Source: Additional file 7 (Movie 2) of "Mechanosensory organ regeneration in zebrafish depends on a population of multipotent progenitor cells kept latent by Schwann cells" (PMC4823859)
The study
The authors use electrical pulses from a microelectrode to destroy single neuromasts (small mechanosensory organs of the posterior lateral line) in living, anaesthetised zebrafish larvae 3 days post fertilization, usually the third trunk neuromast (L3). They then follow the remaining lateral line cells, including the interneuromastic cells (INCs), a thin line of cells that links neuromasts.

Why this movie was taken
It is part of the description of cell behaviour at the injury site. The larva is double transgenic, tg(cxcr4b:mCherry; brn3c:GAP43-GFP). Red is membrane-tagged and marks lateral line cells (neuromast cells and INCs); elsewhere the paper also reports red in muscle cells. Green is a GAP43-GFP fusion that marks hair cells. Single panel of the injury zone, confocal maximum projections (about 20 sections, x25 water objective, 28 °C), one frame every 30 min. The printed clock runs from 30:00 to 42:30, in hours post injury. No scale bar is given.

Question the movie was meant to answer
What do the labelled cells in the injury zone do over this period, and does either label change, when and where?

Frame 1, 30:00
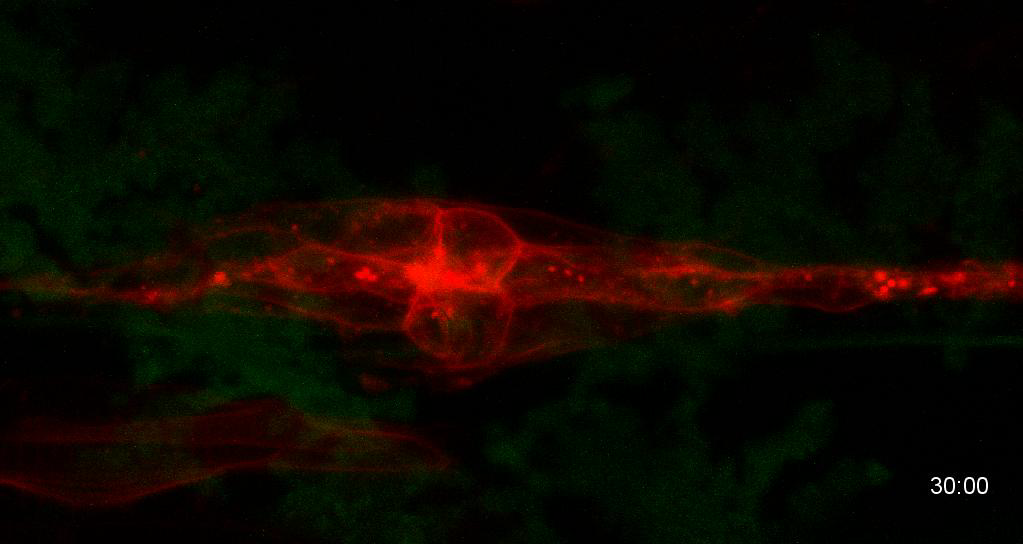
The posterior lateral line is a chain of neuromasts joined by a thin strand of interneuromastic cells (INCs). In each neuromast, support cells surround mechanosensory hair cells, whose apical hair bundles detect water movement. In other work, support cells divide to replace lost hair cells, while INCs, normally held quiescent partly by nearby glia, can act as progenitors and build new neuromasts. Here the whole organ was destroyed, so the test is whether remaining lateral line cells can rebuild it and make hair cells. Membrane mCherry outlines the lineage, and brn3c-driven GFP would report hair cell fate.

Thirty hours after injury, the lineage already spans the injury zone: slender strands run in from both sides and widen into a compact cluster of elongated cells. Two large, rounded cells sit on opposite sides of an intense mCherry focus where several cell borders converge. This is probably packed, constricted apical membrane at the centre of an early rosette, suggesting that the cluster is becoming an epithelial organ. The rounded cells could be preparing to divide or starting to differentiate; one frame cannot tell. No cell shows distinct membrane GFP, only a weak diffuse signal mostly outside the cluster, so there is no clear evidence of a hair cell yet. The separate elongated mCherry profile nearby is probably muscle.

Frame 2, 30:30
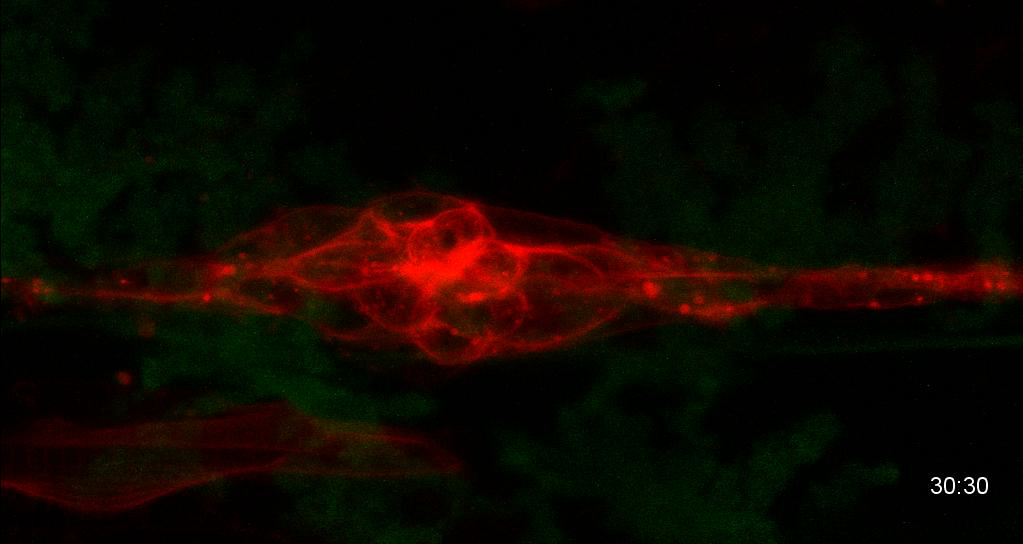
The rounded cells have probably just divided. The two large cells that flanked the mCherry focus are gone, and four or five smaller rounded cells now crowd the same place, with new membrane outlines cutting through the space they filled. This strengthens the earlier idea that they were rounding for mitosis: zebrafish cells commonly complete division in about half an hour, so both could have divided between frames. No cleavage furrow was caught, though, and overlapping cells in the projection or rearrangement could account for some of the outlines, so I cannot assign daughters to mothers.

The new cells stay packed around the intense focus, which has become more elongated. That fits cells keeping a shared apical contact while the cluster adds cells, as a forming rosette would. The strands on both sides remain connected to it. GFP has not clearly changed: a faint haze over the lower cells does not outline any membrane, so hair cell fate remains unproven.

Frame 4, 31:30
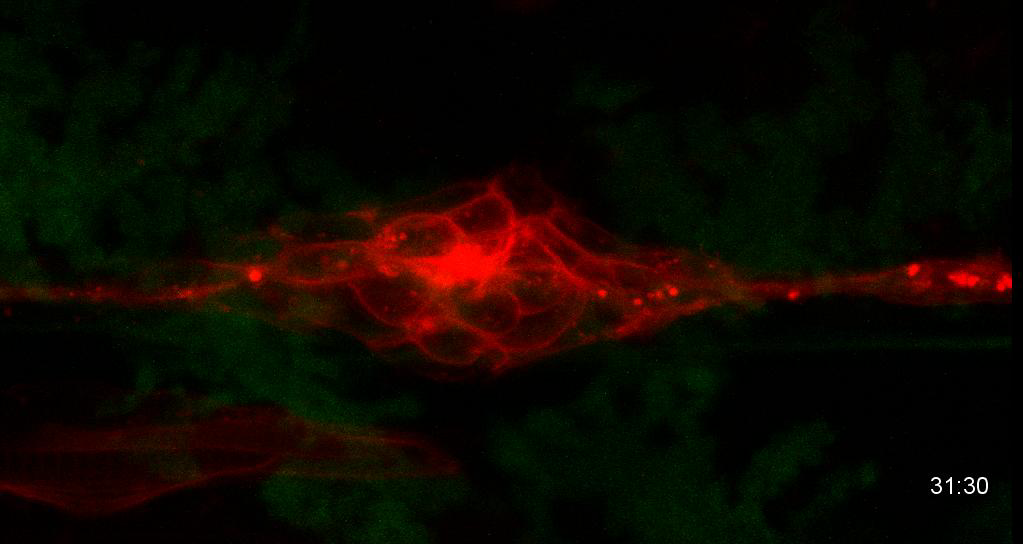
The cluster is rearranging into a more rounded, organ-like epithelium. It has bulged outward, about 15% broader across the axis of the strand than at 30:30, and the small, tightly rounded cells beside the mCherry focus have given way to broader, angular cells with shared borders. This fits daughters spreading and re-adhering after division, which modestly supports the earlier mitosis reading, although neighbour exchange would look similar and I cannot follow individual cells across half-hour gaps.

The focus has grown rather than gathered in: its intense area is about a third larger than at 30:30 and still elongated along the line, and several surrounding cells point toward it. More cells bringing narrow apical ends to a shared centre would enlarge it this way. In the lateral line primordium, RhoA, Rock2a and myosin II drive the apical constriction that holds rosettes together (PMC10820872), and the same is probably at work here; overlap in the projection may add to the intensity. The strand on one side has thinned next to the cluster, possibly because cell bodies moved along it, but both links persist.

No cell membrane shows distinct brn3c GFP, so the shape change is running ahead of any detectable hair cell fate.

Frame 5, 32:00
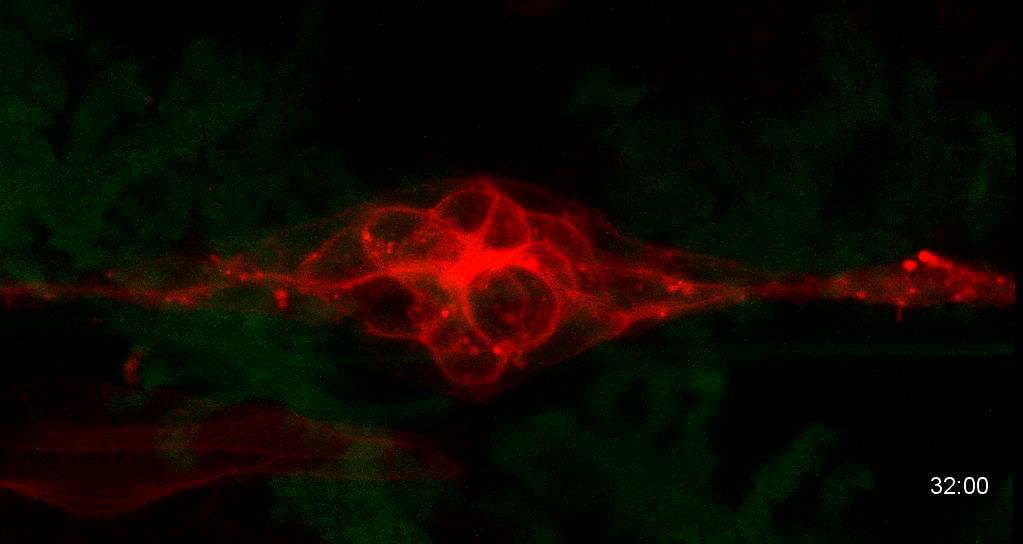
One cell has rounded up against the mCherry focus, probably to enter mitosis. Its smooth, nearly circular outline now fills space held half an hour ago by a smaller rounded profile and its broader neighbour. Dividing epithelial cells typically round near the apical surface, through cortical tension and osmotic swelling, so its contact with the presumed apical centre fits. A faint arc crosses its interior, but I see no furrow; the arc could be an overlapping cell's border. A rounded hair cell progenitor, which in other neuromasts divides into two hair cells, is another possibility.

Around it, the rosette has become clearer: the focus is now star-shaped, with wedge-like and rounded cells converging on it, supporting a shared apical centre. Both strands remain attached, so the forming organ stays continuous with the line. The large cell contains only a faint GFP haze, with no membrane outline, so hair cell fate is still unproven.

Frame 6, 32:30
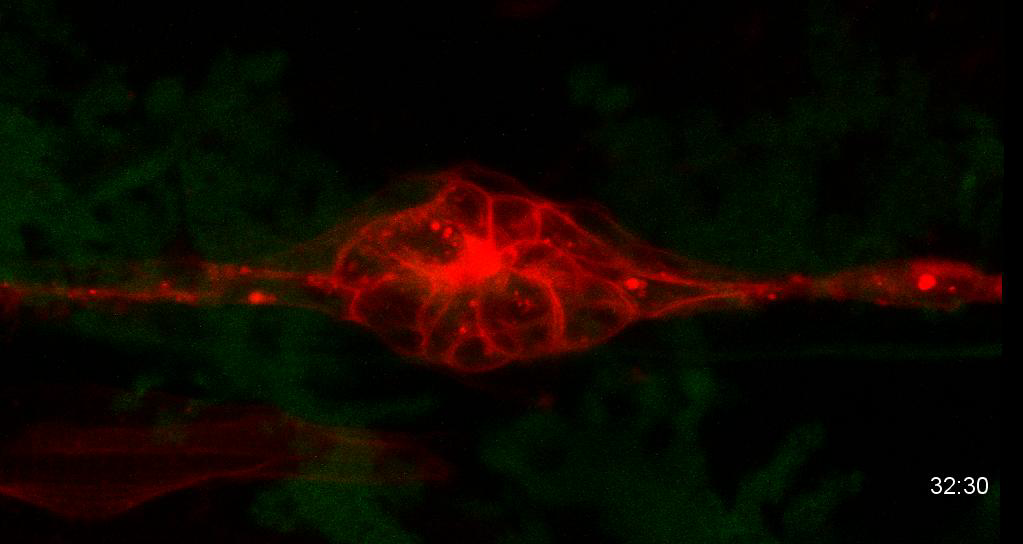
The cluster is compacting into a clearer rosette. More cells now taper toward the mCherry focus like petals, with wider ends facing outward, and the focus has pulled in from a branched star to a blunter patch. This strengthens the case for a shared, constricted apical centre, the arrangement a neuromast needs if its hair bundles are to emerge together. The cluster's outer edge is smoother, and one end meets its strand more abruptly, so cells there have probably been drawn into the epithelium; both strands remain attached.

The rounded cell beside the focus has lost its near-circular outline. A roundish profile, narrower toward the focus, remains in its place between a slender wedge and a broader neighbour. It may have divided, but I see no clear pair of daughters, and that neighbour's space was already partly outlined. Relaxation without division, or a shift of overlapping cells, fits as well, so mitosis remains unproven. No membrane shows distinct brn3c GFP, so organisation still precedes detectable hair cell fate.

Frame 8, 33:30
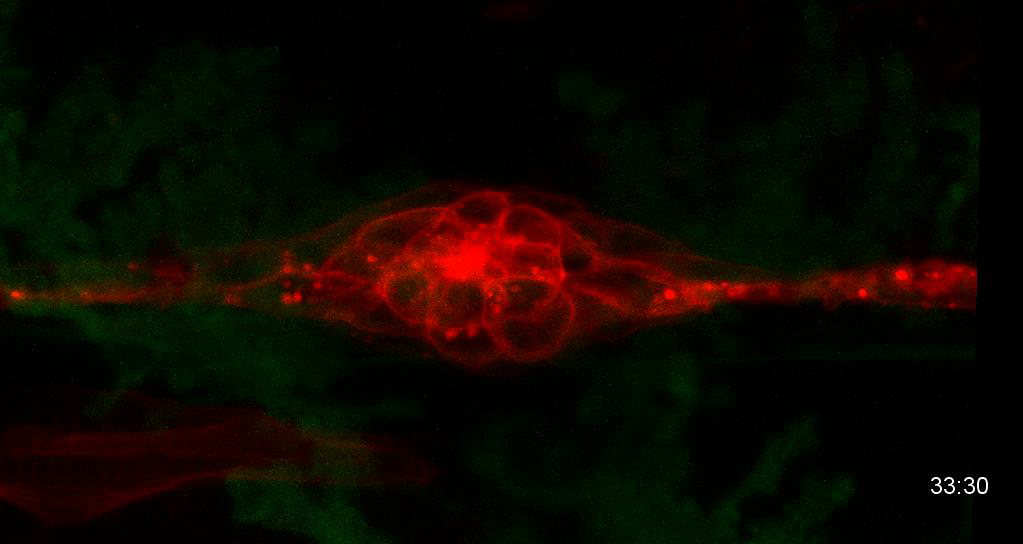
The forming organ now appears to be separating into a compact core and a thinner surrounding layer. Rounded or wedge-shaped cells crowd around the mCherry focus inside a fairly continuous boundary, while slender cells arch past them and taper into both strands. In mature neuromasts, central support and hair cells sit inside a ring of elongated mantle cells, so this may be an early form of that layout; position alone does not prove mantle identity.

The end that looked blunt at 32:30 tapers again, so my suggestion that its cells had been drawn permanently into the epithelium was premature. They may have stretched back along the line, or a small change in imaging depth may have revealed overlying cells.

The focus persists as neighbours change shape, supporting a stable apical centre. Two broad profiles now abut below it, but I see no furrow to establish division. Faint GFP haze outlines no membrane, so hair cell fate remains undetected.

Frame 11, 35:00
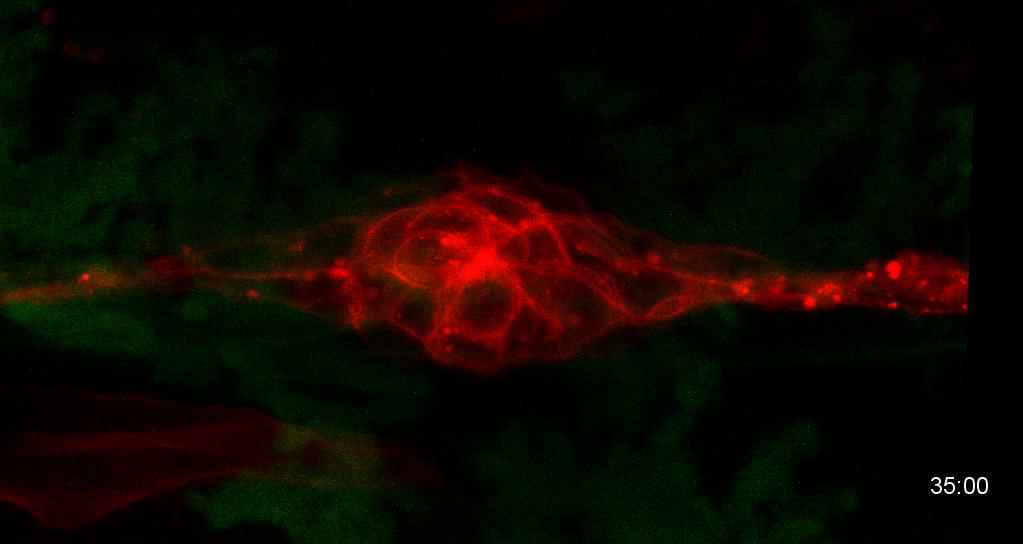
The core cells keep changing shape and place while the organ's plan holds. The broad profiles under the mCherry focus are gone. A rounded cell first lay at the cluster's outer edge, and another became round beside the focus, then gave way to narrower profiles. Now a nearly circular cell sits directly against the focus. In mature neuromasts, support cells move their nuclei toward the apex and round up to divide, so repeated rounding here probably reflects continuing proliferation. I see no furrow, though, and cannot tell whether the edge cell moved inward or a different one rounded.

The focus is smaller and more star-shaped, with membrane borders radiating from it and bright fragments to one side, so the apical centre persists as its neighbours turn over. Curved outlines now wrap both flanks in overlapping layers and taper into the strands, strengthening the core-and-envelope reading. brn3c GFP still marks no membrane, so hair cell fate remains undetected at 35 hours.

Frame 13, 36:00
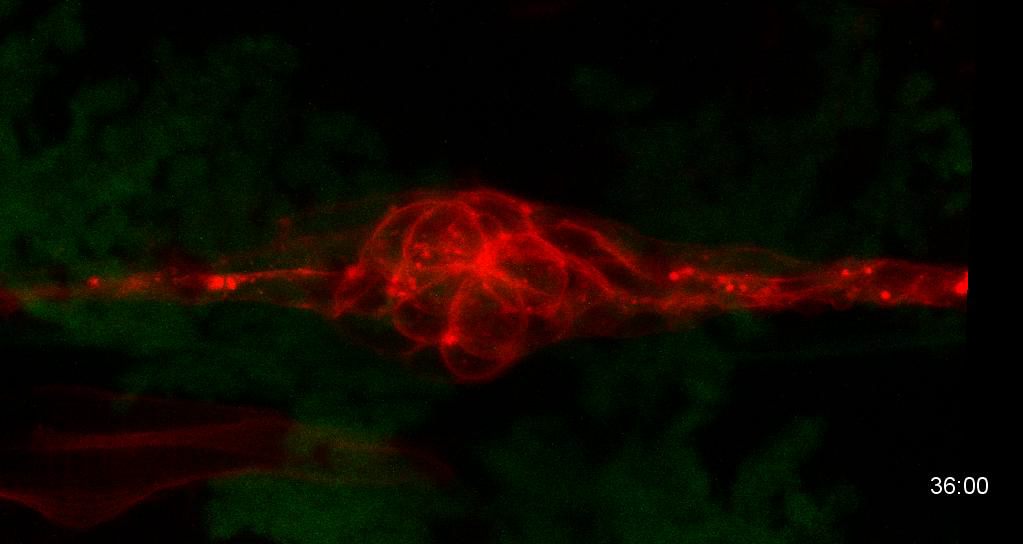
The core cells are now arranged most clearly as a rosette. Several plump, teardrop-shaped cells converge on the mCherry focus like petals. The cluster is about 14% shorter along the line than at 35:00 but no broader across it overall; only the flank holding the plump cells bulges further. This fits cells keeping narrow apical contacts at a shared centre while their bodies swell outward. The focus itself is shrinking, its intense area down by over a third since 35:00, as a tightening centre would, though a change in its depth or tilt is also possible.

The round cell below the focus first enlarged while staying nearly circular, then disappeared as a distinct sphere. A tapered cell now fills much of its place, with a smaller rounded profile at its outer end and another plump cell beside the focus. Division would explain rounding followed by new profiles, but I see no furrow, and relaxation with neighbours moving in fits too.

Bright mCherry puncta appeared in or over the round cell and later lie over cells across the focus. They are probably endosomes or lysosomes, perhaps holding engulfed debris. Slender cells still flank the core and both strands persist. brn3c GFP outlines no membrane, so hair cell fate remains undetected.

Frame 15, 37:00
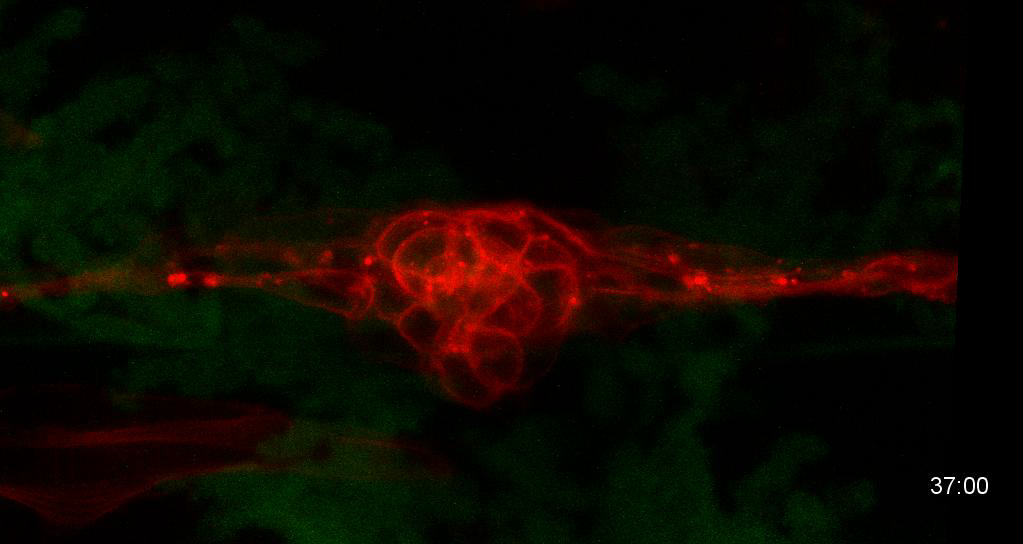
The core is being subdivided into more, smaller cells, probably through continued division. Below the mCherry focus, the tapered cell and the rounded profile at its outer end first appeared as one large oval body. Two similar-sized cells now lie there side by side with a sharp shared border, pushing that flank of the organ further outward. This is one of the better candidates for a mother and two daughters, but two profiles were already there at 36:00, so cells sliding out of overlap would look similar. The plump cell across the focus has also given way to smaller, angular outlines.

The petal pattern has loosened: the star-shaped focus has broken up into a dimmer, uneven patch, and a separate bright junction sits where the lower pair meets the core. The intense area is about a third of that at 36:00, while mCherry over the organ as a whole holds steady, so the label there has dispersed rather than bleached. Dividing cells may be disturbing their apical contacts, or the apex may have tilted relative to the projection; lasting loss of the centre cannot yet be judged.

Slender flanking cells and both strands remain. A faint GFP patch in the core barely exceeds the haze and outlines no membrane, so hair cell fate is still undetected.

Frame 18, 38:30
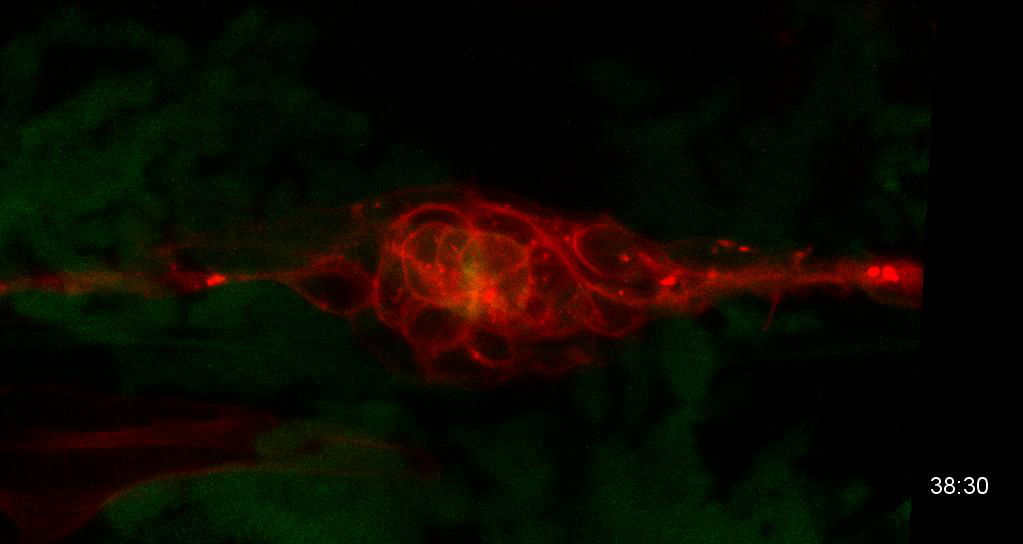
Hair cell fate is now probably switching on in the rebuilt organ. brn3c GFP first rises clearly in the core at 37:30, over a rounded body near the mCherry focus, concentrates there by 38:00, and by 38:30 faintly outlines two bodies on either side of a bright streak that crosses the axis of the line. It strengthens in every frame while GFP outside the organ stays nearly level, so this is unlikely to be general haze. Because GAP43-GFP is membrane-targeted, the streak is probably their shared border or crowded apices. In other neuromasts each hair cell precursor divides into two daughters (PMC7806267), so this may be a sibling pair lying along the line; half-hour gaps hide whether one labelled cell divided or a neighbour switched on later.

The apical centre has not recovered: mCherry still gathers beside the GFP streak, but its intense area remains less than half that at 36:00, and far below that of the early rosette. The lower pair has flattened back into the organ, while outer cells remain unlabelled and arch around the core, as support or mantle cells would. Rounded cell bodies now sit where both strands join, possibly INCs arriving or edge cells moving outward.

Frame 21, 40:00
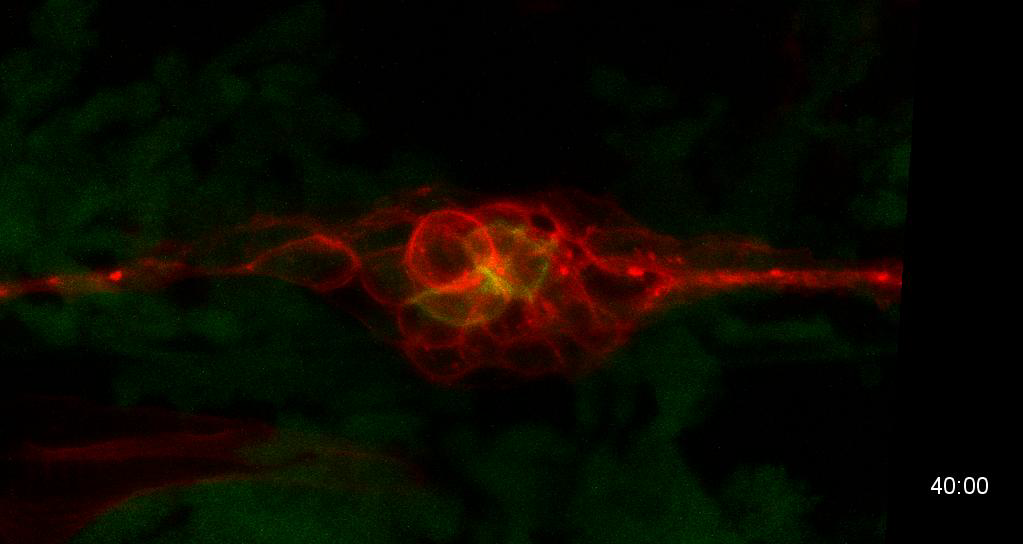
Hair cell differentiation is now well supported: the brn3c GFP outlines that were faint at 38:30 have strengthened about threefold or more and trace two facing cells meeting at a bright bar. That bar is probably their shared membrane or crowded apices, where hair bundles would later emerge. The pair is also changing its orientation: the bar lay almost straight across the line at 38:30, leaned by about 20° through 39:00–39:30 and by about 40° at 40:00, leaving one cell lower than its partner. In other neuromasts, newborn sibling hair cells rock against each other for about 90 minutes and then often roll to exchange places (PMC7806267), so this tilt fits a young pair. It could equally be a push from a neighbour, and I saw no division produce the two cells.

That neighbour is a large cell that rounded into a near-perfect sphere by 39:30, beside and overlapping the pair, and has kept that shape for at least half an hour. It has strong mCherry but little GFP of its own, so it is probably a support cell preparing to divide, though no furrow shows. Proliferation may therefore continue alongside differentiation. Peripheral cells remain GFP-negative, so hair cell fate stays central, and both strands persist.

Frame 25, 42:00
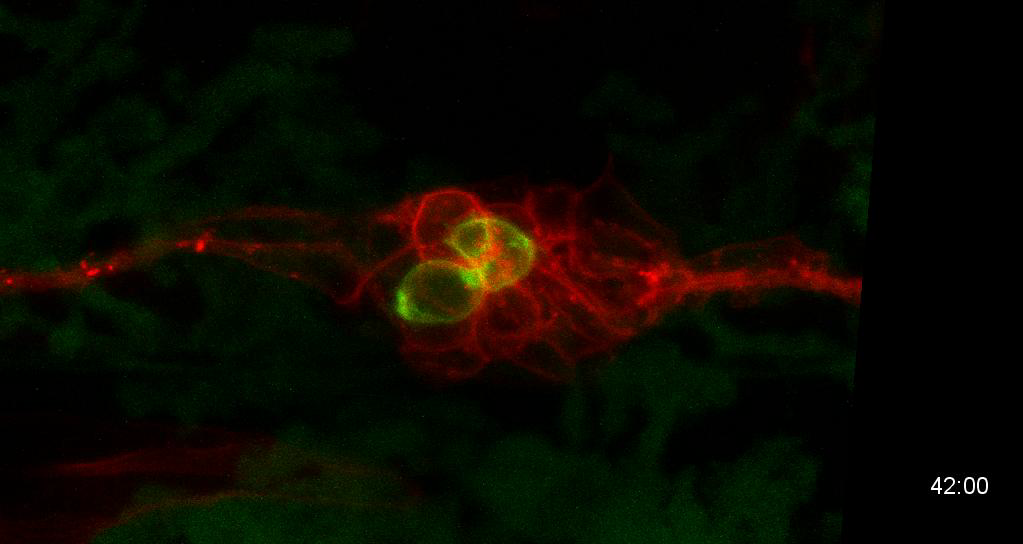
The first hair cells are maturing as a distinct central pair. brn3c GFP rises about 2.5-fold from 40:00, with its largest step by 40:30, and marks two main cell bodies that meet at the apical centre. The lower one, indented at 41:00, is now rounded, with GFP concentrated at the shared contact and at its opposite end. The pair's axis leaned further from the line, to roughly 50° around 41:00, and has since swung part of the way back. That fits rocking without exchange of places so far, though changing cell outlines contribute to the angle.

The lower cell now looks mostly GFP-labelled. mCherry along its outer edge dropped between 40:30 and 41:00 and then held level; so sudden a step suggests less overlap with neighbours rather than gradual shutdown of cxcr4b expression. The partner extends a GFP-positive lobe over the neighbouring sphere, ending as a small ring. Young hair cells make apical protrusions in other neuromasts (PMC7806267), but this one reaches over a neighbour, and a third cell is possible; the projection cannot separate them.

That mCherry-rich sphere has kept one outline of constant size for about two and a half hours. A band crossed its interior at 40:30, but no two cells separated, so my reading of it as a cell preparing for mitosis now looks doubtful. The rounded cell at one strand has given way to slender outlines. Surrounding cells remain GFP-negative.

